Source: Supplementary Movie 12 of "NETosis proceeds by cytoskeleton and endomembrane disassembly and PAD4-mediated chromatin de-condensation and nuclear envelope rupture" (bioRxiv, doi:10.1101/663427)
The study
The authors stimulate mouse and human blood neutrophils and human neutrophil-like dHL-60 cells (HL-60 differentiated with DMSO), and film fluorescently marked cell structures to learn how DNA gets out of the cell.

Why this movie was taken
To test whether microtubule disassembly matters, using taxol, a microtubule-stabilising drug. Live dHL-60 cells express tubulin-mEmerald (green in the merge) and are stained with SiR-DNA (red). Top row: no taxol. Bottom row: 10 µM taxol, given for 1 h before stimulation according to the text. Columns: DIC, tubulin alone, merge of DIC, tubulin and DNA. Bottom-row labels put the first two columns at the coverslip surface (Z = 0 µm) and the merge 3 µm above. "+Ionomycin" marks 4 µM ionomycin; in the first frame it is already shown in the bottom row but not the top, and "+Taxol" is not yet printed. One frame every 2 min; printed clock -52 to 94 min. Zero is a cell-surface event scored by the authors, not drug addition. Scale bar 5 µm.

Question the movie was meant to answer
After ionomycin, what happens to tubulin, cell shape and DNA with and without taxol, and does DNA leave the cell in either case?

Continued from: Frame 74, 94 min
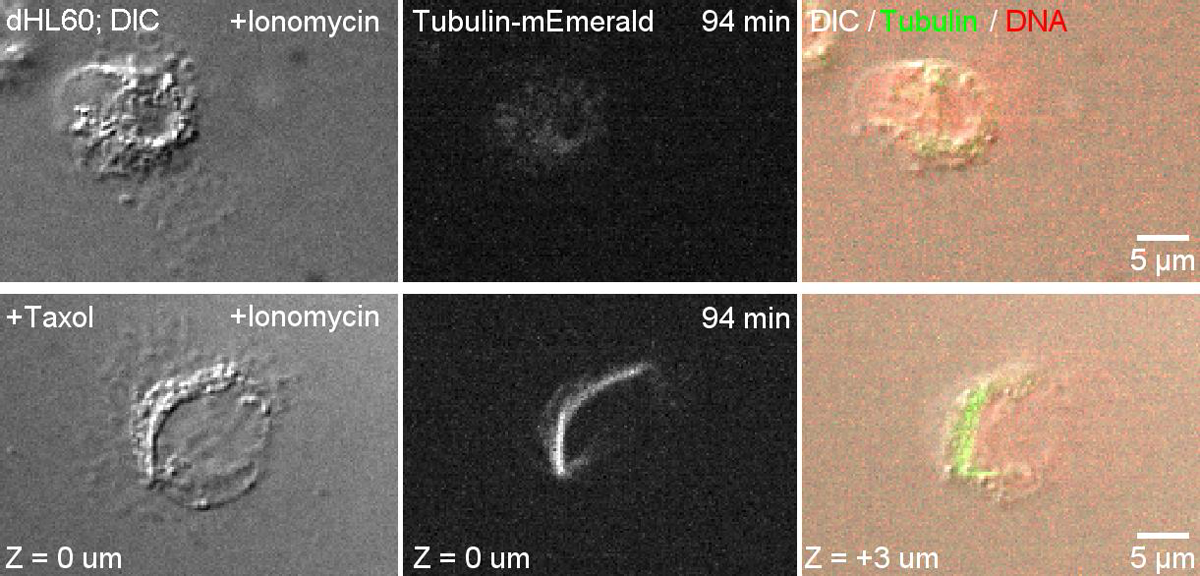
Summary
Ionomycin's calcium load probably acts on a dHL-60 cell in steps, affecting the surface and cytoskeleton first, then the nuclear envelope and chromatin, and finally the plasma membrane. Before ionomycin was marked at -14 min, the untreated cell crawled and reshaped its microtubule array reversibly. Its centrosome-like focus was still clear at -10 min, then weakened, and by 2 min its tubulin was a lasting haze, probably from disassembly. The taxol-treated cell, already in ionomycin at -52 min, kept cycling between spreading and contraction while moving thick bundles around its lobed nucleus.

Near time zero, new specks appeared around both cells, consistent with membrane shedding. Between 2 and 4 min tubulin flooded the untreated cell's nucleus, as if the envelope broke suddenly, and DNA then spread through most of the cell by about 22 min. In the taxol cell the nuclear gap faded from about 6 min, and DNA expanded from about 24 min. Both cells stopped crawling, and the untreated one rounded into a near-sphere by 56 min. The taxol cell ruptured between 64 and 66 min and the untreated cell between 66 and 68 min: diffuse tubulin washed out and DNA signal passed the former margins. Afterwards only inert remnants were left, the taxol cell's with a persistent bundle.

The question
This movie answers the question partly. Without taxol, tubulin structure gave way to haze by about 2 min, the nuclear barrier failed at 2-4 min, the cell rounded, and DNA passed the margin by 68 min; only a small centrosome-like spot stayed. With taxol, one thick bundle survived through 94 min, and DNA still escaped, by 66 min. Complete microtubule disassembly is therefore not required in this cell. Frames at 2 and 94 min show the tubulin contrast, and 64-68 min shows release, although extracellular DNA signal is faint and diffuse. With one cell per condition and only partial stabilisation, the movie cannot show whether disassembly affects the frequency, speed or extent of release.

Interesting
1. The taxol cell spent at least 52 min in ionomycin before time zero, the untreated cell about 14 min, yet both ruptured 64-68 min after zero. This is weak evidence that taxol delays the early steps, because untreated cells in the study's other movies waited from about 2 to 52 min. The steps after shedding may instead run on a steadier clock. Timing many cells from ionomycin addition, with vehicle controls, would test both ideas.

2. Tubulin entered the untreated nucleus within one 2 min interval but equilibrated with the taxol nucleus over about 6 to 40 min, in both cases long before rupture of the cell. The envelope may tear in one case and leak in the other. Confidence is moderate that both leak early and low for the difference, since planes and cells differ. Z-stacks with lamin, an envelope marker and a nuclear-localised fluorescent protein would separate leakage from lamina rupture.

3. In the taxol cell, DNA lay opposite the bundle by 52 min and later extended past that margin. Stiff polymer might bias where chromatin exits, but the untreated cell also released DNA to one side, in much the same direction, so fluid drift explains it as well. Mapping rupture sites against bundles in three dimensions and against flow direction, using a membrane marker and an impermeant DNA dye, would test it.

